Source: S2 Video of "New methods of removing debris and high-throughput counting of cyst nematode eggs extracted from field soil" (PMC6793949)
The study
The authors develop ways to separate eggs of the soybean cyst nematode, Heterodera glycines, from soil debris, and to count them automatically with a flatbed scanner or a lensless imaging setup.

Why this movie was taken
It demonstrates the lensless egg counting software. Eggs and residual debris, from the interface layer after centrifugation with 50% OptiPrep, are pumped at 1 mL per hour through a flow chip cut from double-sided tape (imaging chamber 2.1 × 2.4 × 0.2 mm). A pinhole LED lights the chip and a bare CMOS sensor records holograms, which are then computationally reconstructed. Images are greyscale with no fluorescence. The software subtracts successive frames to find moving objects and tests their size and shape. Cyan marks detected eggs with a number; cyan text gives frame number and running count. The paper does not explain the large cyan rectangle. Recording was at 1 frame per second; an opening title card says playback is 10x. No scale bar is visible in the frames supplied.

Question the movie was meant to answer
Can eggs be recognised and counted among debris as the sample flows through the chip?

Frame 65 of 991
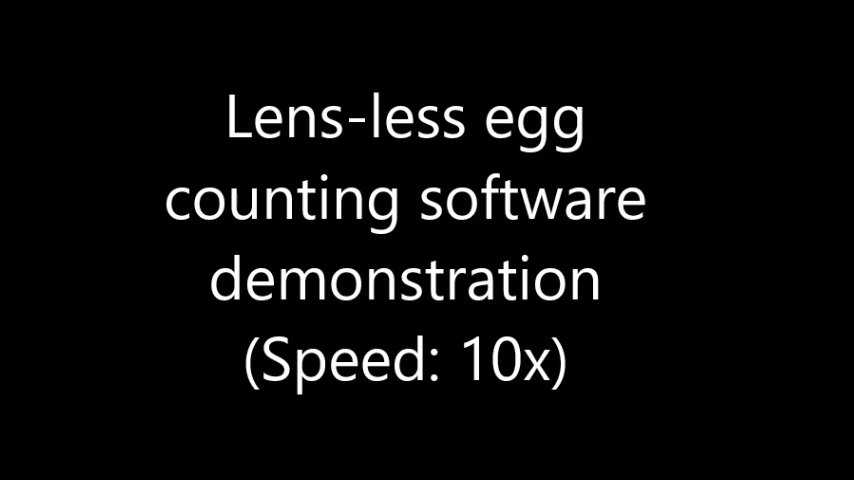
Soybean cyst nematode eggs are the living part of this system. In *Heterodera glycines*, a female feeding on a soybean root fills with eggs, and her dead body wall hardens into a cyst that shelters them in soil, often for years. Each egg is an elongated capsule roughly 0.1 mm long, with a tough, chitin-containing shell around an embryo or a folded juvenile. The juvenile moults once inside and hatches as the infective second stage, so egg number estimates the threat to the next crop.

Here the eggs have been freed from cysts and concentrated at the interface above 50% OptiPrep, because they are less dense than that medium while most mineral grains sink. Light organic debris can stay with them. Unhatched eggs cannot swim, so their travel should reflect pumped flow: at 1 mL per hour the mean speed works out at about 0.6 mm per second, giving each egg only a few recorded frames in the chamber. The test is whether size and shape distinguish eggs from debris; it does not report viability or hatching.

This frame is only the title card, announcing tenfold playback. No egg is visible yet, so their abundance, developmental stage and condition remain unknown.

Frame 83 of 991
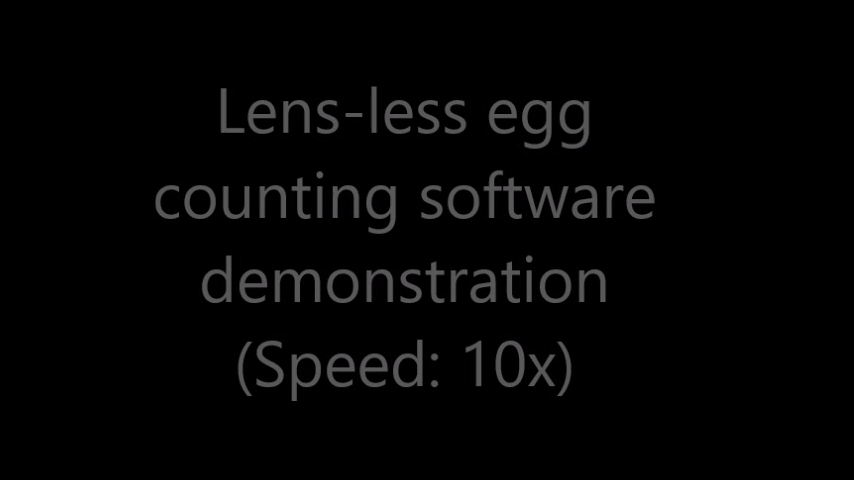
The eggs are still out of view: the title card is only fading, so this interval tells us nothing yet about how the eggs travel, how many there are, or what state they are in.

Once the chamber appears, the eggs' own build should be what sets them apart. A cyst nematode egg keeps nearly the same size and elongated outline from one egg to the next, because its shell is stiff and the embryo develops inside it without enlarging it much, whereas soil organic fragments vary widely. The likely difficulties are also biological: a plant fragment of similar length could pass as an egg, while eggs stuck together, or tilted in the 0.2 mm deep channel so that they look shorter, could be missed. These are expectations, and no frame so far tests them.

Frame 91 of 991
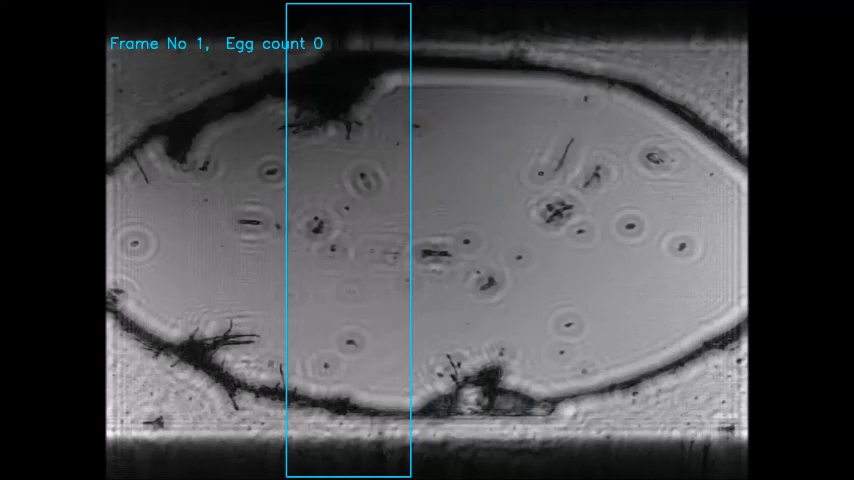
The eggs, if present here, are now suspended among soil debris, and the count of zero does not mean that none are there: the software finds objects by motion, and this first frame has no earlier one to subtract. About two dozen particles share the chamber, and they vary as soil organic matter does, from small compact specks to thin fibres and a coarse clump. A few short oval bodies, including two with a paler interior, are plausible eggs, since a thin shell around a translucent embryo or juvenile should pass some light. That is a guess from shape; pollen, spores or plant fragments could look similar. The halos around them are diffraction fringes, not shells or gelatinous coats.

Dark, branching material is lodged along the chamber walls, probably root fibres or fungal filaments. It could snag passing eggs, but while stationary it should cancel out in subtraction. One frame cannot show flow or stage.

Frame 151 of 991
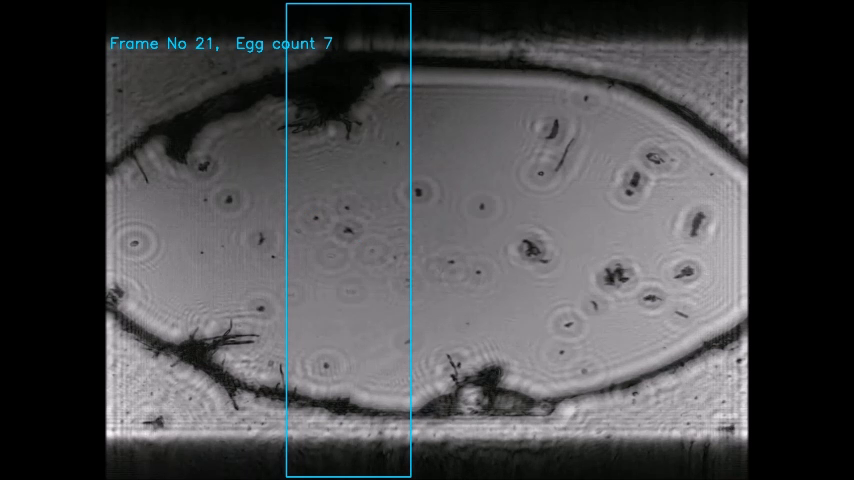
The sample is now carried through as a passenger of the pumped flow, and the software has begun to recognise eggs, although few of its choices look like eggs. Nearly all the free particles are replaced within several recorded frames, many covering about 6 to 19% of the visible channel per second, and the count climbs from 0 to 7 over 20 seconds. That is roughly 1,200 per mL, a rough figure from so few.

Each label marks where a body lay one second earlier, always inside the rectangle, so this is probably a counting zone. Traced back, six of the seven bodies are branched, lobed or clumped, as soil organic debris is. The exception is egg 4, a smooth capsule about twice as long as wide, as a stiff shell would give, until a smaller body crowds it. Clumps may hide eggs, so the other six are not certain errors.

The fibre, several specks and one of the pale-centred ovals I called plausible eggs have not moved, so they are stuck to the chip. If that oval is an egg, motion-based counting would ignore it. The frames do not resolve embryos or juveniles, so stage and viability remain unknown.

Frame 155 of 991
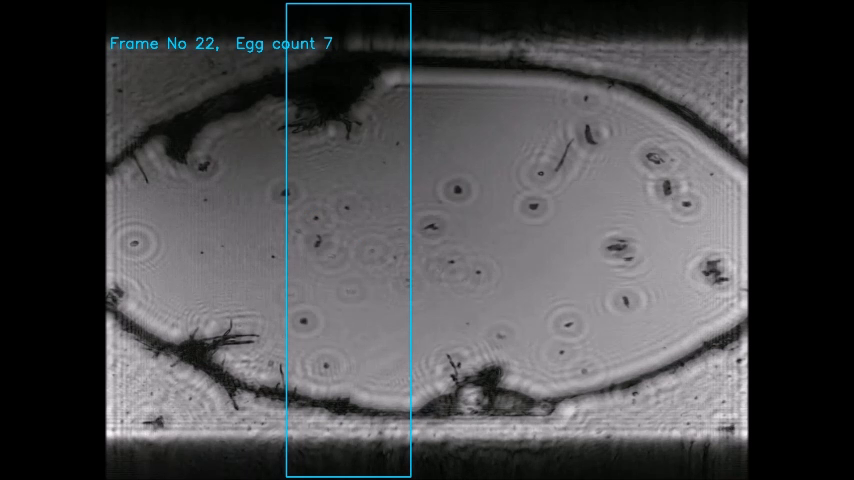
No new egg is recognised over this second: the count stays at 7 although debris keeps arriving. At least two moving bodies now lie inside the rectangle, one two-lobed and one small and compact, and neither is labelled. This fits a size and shape test, but it cannot prove that neither is an egg.

All the moving particles travel downstream, at unequal speeds. Two coarse clumps advance more than twice as far as a curved fragment near the wall, and in a touching pair the smaller body pulls ahead. Flow is slowest against the walls, floor and ceiling, so depth in the channel probably explains much of this. The clumps also change outline, probably tumbling in the shear; a rigid egg that tumbled would likewise look shorter end-on.

The rectangle is wider than even the fastest step seen over this second, so slow eggs could appear in it two or three times and risk recounting unless the software tracks them.

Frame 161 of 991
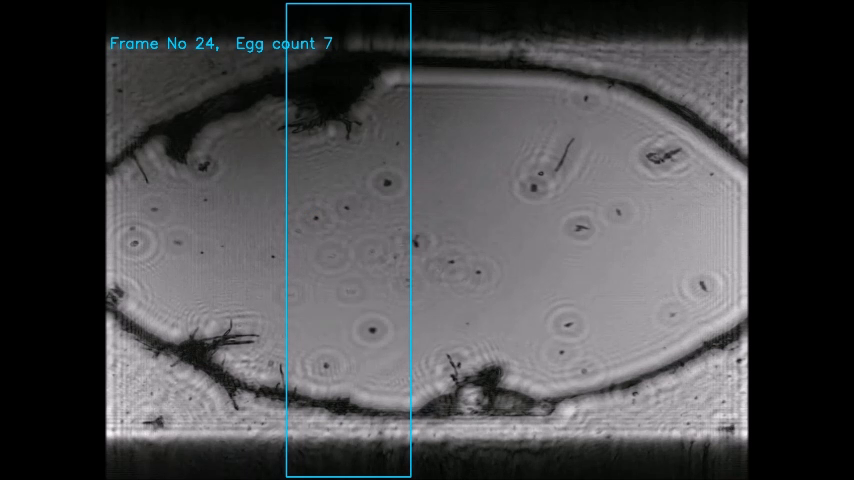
The chip is passing mostly rejected debris now: over two seconds the count stays at 7, and none of the three bodies crossing the rectangle is labelled. Each lies in it for at least two recorded frames, so the size and shape test turns them down repeatedly. One changes from elongated to compact on the way, as a tumbling flake or end-on egg would, so outline alone cannot settle what it is.

Supply is also thinning. Upstream of the rectangle, apart from stuck material, only two faint bodies have entered, so few candidates are available. Patchy arrival like this is probably uneven suspension or settling upstream.

The curved fragment near the wall drifts over a stuck pale-centred oval, and the two silhouettes merge. Whether they touch or lie at different depths is unresolved; an egg overlapping debris this way could fail the test.

Many bodies cover only about 6 to 12% of the visible channel per second, so they need roughly 8 to 17 seconds to cross it.

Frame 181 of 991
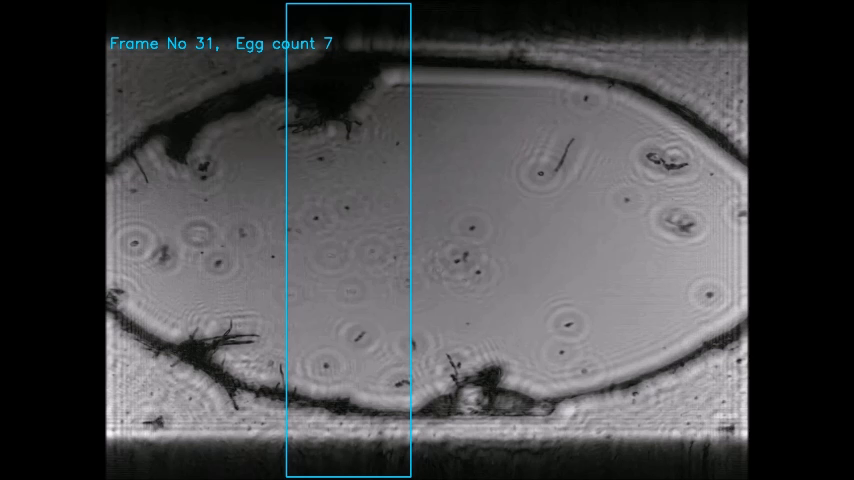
The chip carries a fresh batch of debris but no recognised egg: the count holds at 7 over another seven seconds, bringing my rough density down to about 800 eggs per mL. Supply has recovered, with several bodies upstream and at least two unlabelled ones inside the rectangle, so the pause now reflects what is arriving or being rejected, not an empty stream.

A large clump is probably riding the fast central layer. It goes from bar-like to compact to diffuse, fitting tumbling, though defocus may add to this. It covers about 15 to 23% of the visible channel per second, at its fastest more than the rectangle's width. An egg at that speed might get only one test, perhaps end-on, or none.

The curved fragment has stopped over the stuck oval and stays for about six seconds, which favours snagging over passing at another depth. That fouling is downstream of counting, so it should cost no eggs yet.

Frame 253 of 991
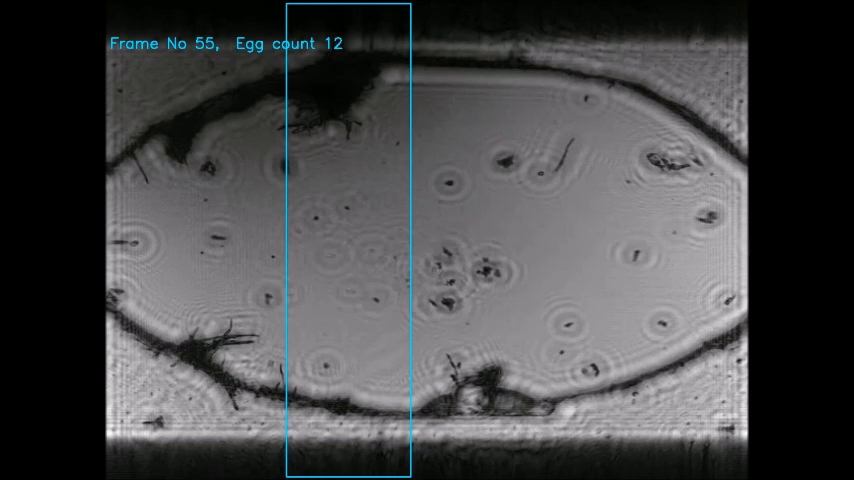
The software keeps adding eggs in small, irregular numbers, from 7 to 12 over 24 seconds, with a ten-second pause after egg 9. That is about 750 per mL for this interval, close to my earlier 800, so supply looks sparse and patchy. None of the five newly counted bodies looks like a bare egg, however. Each lay at its label a second before the label appeared, and they are irregular: 8 and 10 include slender pieces, 9 is a compact clump, 11 is lobed and 12 branched. Egg-sized debris that passes the test, or eggs with debris attached, could both explain this. The speck beside label 11 has not moved and was not what was tallied.

Debris is meanwhile colonising the channel just past the zone. One dark clump stops there within the first eight or nine seconds, then others lodge beside it, while loose bodies still pass. Stopped fragments probably cling to the floor or ceiling, where flow is slowest, and catch later arrivals; sticky organic coatings could help, but that is a guess. The snagged fragment over the oval also persists. Eggs trapped here have already crossed the zone, so counting should suffer only if the pile spreads upstream or disturbs flow.

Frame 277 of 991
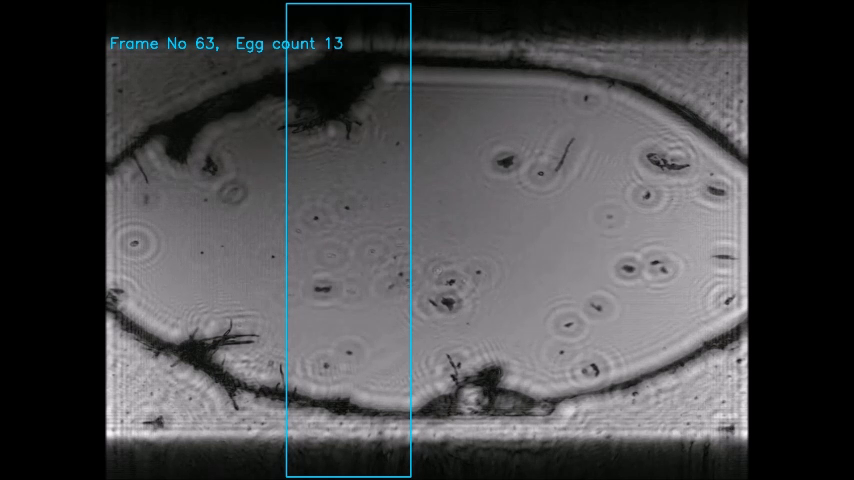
The software recognises one more egg in eight seconds, and this one both looks and behaves like an egg. A smooth, capsule-like body enters the zone and is labelled 13; over the next five seconds its outline stays about 2.3 times as long as wide and varies in length by less than a tenth, as a stiff-shelled egg would. It slows from about 12% to 7–8% of the visible channel per second, probably because the flow spreads out beyond the debris lodged on the wall. It crosses the stuck fibre without snagging.

The pile is less permanent than I implied: its largest clump holds for about five seconds, then moves off downstream after other fragments reach it. Collision or added drag probably freed it. Two clumps remain, and another fragment has newly lodged farther downstream.

Other short rods pass uncounted; missed eggs or plant fragments are both possible. At about 750 counted eggs per mL overall, supply looks unchanged.

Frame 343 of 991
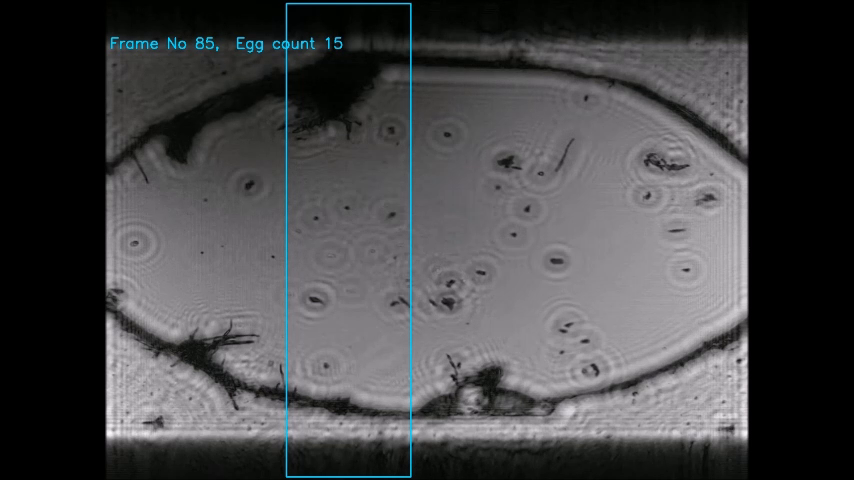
Eggs are reaching recognition more slowly: only two are added in 22 seconds (13 to 15), the second at second 76. That is about 330 per mL here, bringing the running figure down to about 640, though two are too few to show a real fall in supply. Neither looks like a bare egg: 14 is a coarse branched clump and 15 a large crescent, so debris or hidden eggs may be entering the count. Debris still arrives steadily.

One smooth oval goes uncounted. It can be followed from upstream, through a single recorded position in the zone at second 81, to the channel beyond four seconds later, keeping a steady outline. It is only about three quarters as long as the capsule counted as egg 13, with little more than half its projected area, so the test may have rejected it on size; a small seed, a plant fragment or an egg seen tilted would all fit. Another dark oval has just entered the zone and remains unjudged.

The two lodged clumps hold throughout, and a fragment beside them persists. Other bodies overlap the snagged debris and then disappear, so trapping is selective. The pile has not clearly spread into the counting zone.

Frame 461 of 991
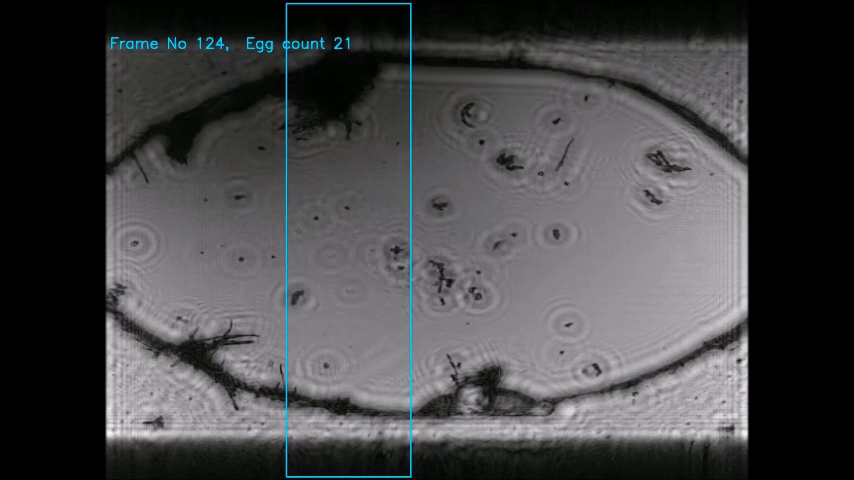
The count again rises at a modest, fairly even pace, from 15 to 20 by second 111 and to 21 at 116, and then holds for eight seconds. Six in 39 seconds is about 550 per mL, and the running figure is about 610, so the previous slow spell was probably uneven arrival, not a lasting fall. Traced back one second, none of the six is a clear smooth capsule: 16 is a curved piece, 17, 18 and 20 are wedge-like or ragged, 19 is a coarse branched clump and 21 is kinked. In the final pause similar coarse debris crosses the zone unlabelled. The test therefore rejects some branched debris and passes some, unless these bodies hide eggs.

The fouling keeps turning over. The clump counted as egg 19 runs into the larger lower clump at second 106, and both are gone from that spot a second later, leaving a small fragment: collision or added drag evidently sweeps deposits away. The upper clump persists and a branched mass overlaps it at the end; whether it is caught is unclear. Several specks have newly lodged farther downstream, near the stuck fibre, and one small body sticks upstream of the zone by second 116. Most deposits lie past the zone, so most trapping there should not remove eggs before counting.

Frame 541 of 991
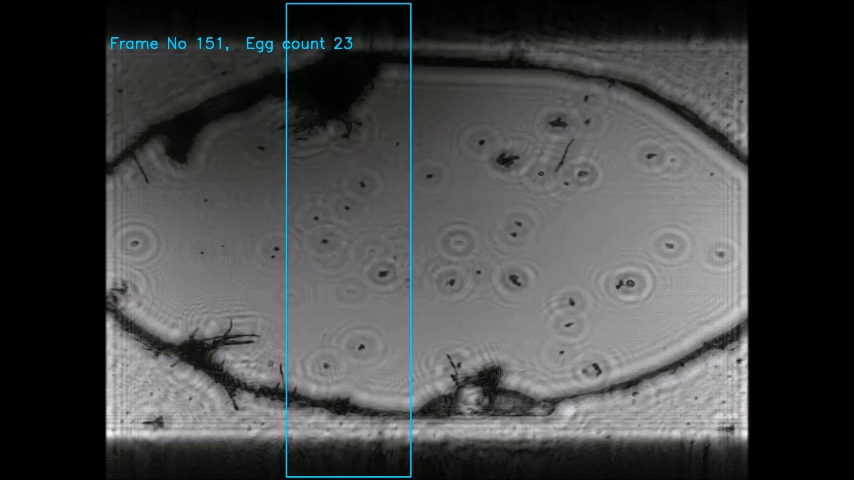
One smooth capsule is apparently counted twice. Label 22 at second 126 and label 23 at second 127 mark successive positions of the same slowly moving, rod-like body, which advances only about 5% of the visible channel per second and so is tested twice in the zone. It matches egg 13 in length and is a little slimmer, so it may well be an egg, but it is one. It then meets a fragment lodged just past the zone and leaves with it as an irregular pair. After that the count holds at 23 for 24 seconds while debris keeps arriving. The interval averages about 270 per mL as counted, half that without the repeat, and lowers the running figure to about 550.

A possible missed egg is a pale-centred oval beside a forked fragment, which lodges downstream by second 128 and stays; a similar pair was just past the zone four seconds earlier, so they probably travelled together. If the oval is an egg, the attached fragment could spoil its outline for the test.

Fouling remains patchy. A curved, branched mass slides over the long-snagged fragment at second 130, and a second later the fragment and the stuck oval beneath it are carried off, after holding together since second 24. A clump that stops over a lodged speck by second 143 is still there at 151. One small body sticks inside the zone from about second 139.

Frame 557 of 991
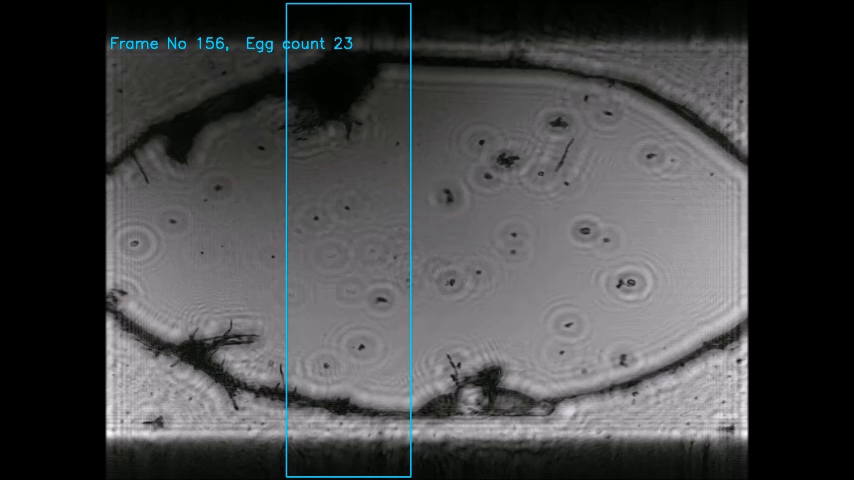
Still no egg is recognised, so the pause since label 23 reaches about 29 seconds and the running density falls to about 530 eggs per mL. A fast body now gives my earlier single-test worry a concrete case. A smooth dark oval with a paler centre travels about 12 to 18% of the visible channel per second. It lies just upstream of the zone at second 153 and beyond it at 155, leaving one recorded position inside for testing. It goes uncounted, but its outline is only about 60% as long as the capsules counted as eggs and stays so for four seconds, so it may have been refused on size; a spore or plant cell fits as well as an egg seen tilted.

Deposits both trap and release debris. A second coarse clump, which halted in mid-channel at about second 150, stays until another reaches it at 153; the pair then moves off by 155, so impact or added drag probably freed it. The clump over the lodged speck near the fibre is still held. A pale-centred fragment near the lower wall, in place since about second 35, also moves off by second 156, while a small body lodges beside the upper clump. The suspected oval with its fragment remains stuck.

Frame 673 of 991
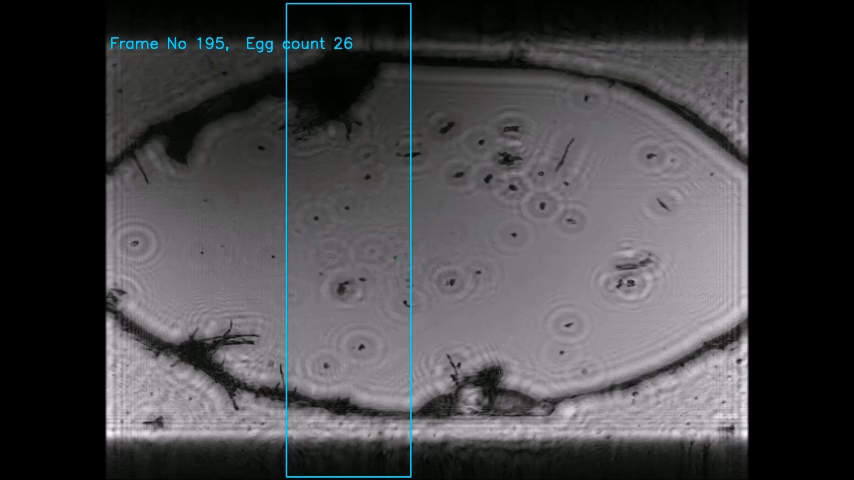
The count stalls and then resumes along with the debris, so the long pause is probably largely patchy supply. It stays at 23 until second 182, about 55 seconds without a recognised egg. At the earlier rate nine or ten would be expected, so chance in a steady stream now looks unlikely. Upstream fluid is nearly empty at seconds 163 and 169. By 181 several bodies are in or approaching the zone, and the count then reaches 25 by 183 and 26 at 194. What resumes may be debris more than eggs: 24 is a two-lobed body, 25 a curved fragment and 26 a long kinked piece, none a smooth capsule. Uneven suspension or clump release upstream could cause the bursts. The running density is about 480 per mL.

Deposits keep turning over. A fragment caught on the stuck fibre by second 164 holds for about 20 seconds and is gone at 185, as a coarse clump sweeps past it and before a long branched piece crosses the fibre at 188; the clump probably knocked it loose. The clump nearer the wall also leaves, after nearly 40 seconds. The suspected oval and its fragment remain stuck, and another body lodges at the zone's downstream edge by second 179.

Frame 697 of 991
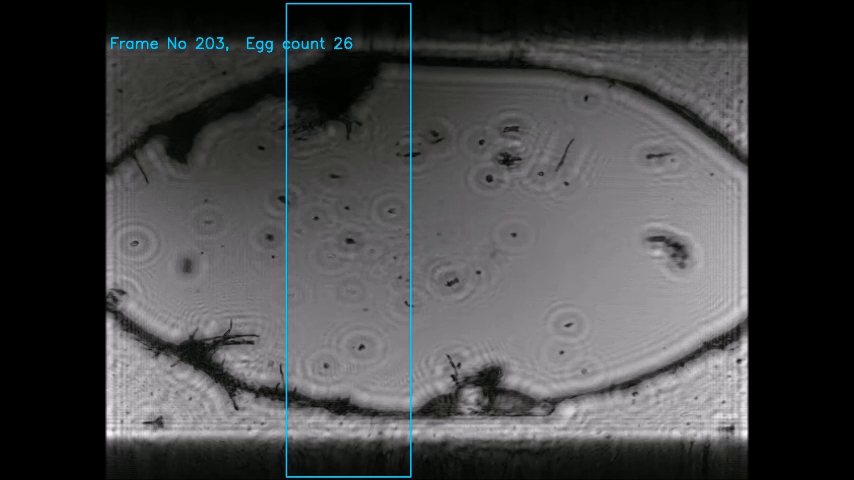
Egg recognition pauses again, at 26 for eight seconds, bringing the running density to about 460 eggs per mL. Supply is probably part of the reason: the fluid upstream is nearly clear until second 199. A new batch has reached the zone by 203, with several small compact bodies still unlabelled and perhaps not yet judged.

The suspected egg with its forked fragment breaks free after about 70 seconds. A dark clump, probably one that had just crossed the zone unlabelled, lies against it at second 199; the merged mass is near the outlet a second later and then gone. Collision or added drag probably tore it loose, so an egg caught this way need not stay trapped.

A large irregular mass shows that my single-test worry was too mild: it goes from the zone's upstream edge to its downstream edge in one second. An egg riding that fast central flow could pass through almost entirely between recordings.

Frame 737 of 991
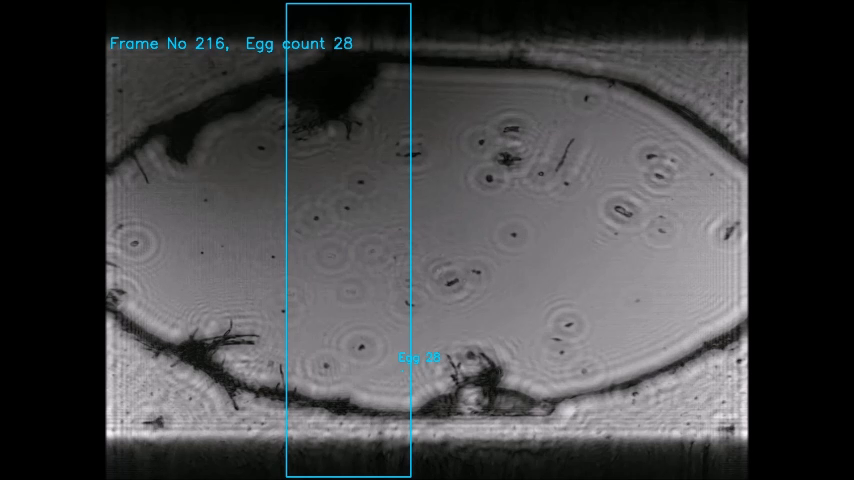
The strongest missed egg so far crosses the zone at second 204. It is a smooth dark capsule matching egg 13 closely in length, width and outline, and it keeps that outline for four seconds, as a stiff-shelled egg should. It is fast, covering about 18 to 26% of the visible channel per second, and has just one recorded position in the zone; the count stays at 26. The small compact bodies of the same batch also clear the zone by second 205 uncounted.

The count then rises to 28, two in 13 seconds, about 550 per mL here and 470 overall. Egg 27 is an elongated, pointed spindle just upstream at second 207, which turns nearly crosswise by 209, as a stiff body can in shear; it is about 40% longer than the smooth capsules, so a plant fragment is likely. Egg 28 follows irregular bodies slipping past the wall filaments, which then overlap wall debris.

A pale-centred capsule of about egg length, its outline dark and its interior clear, crosses the zone from second 209 to 211, unlabelled in at least two recorded positions. A trailing rod and a smaller body crowd it there, but they overlap it only beyond the zone, at about second 213, before the rod moves ahead. Crowding, or a clear interior that leaves little dark area to measure, could explain the miss. It might be an empty eggshell, an egg or a plant cell.

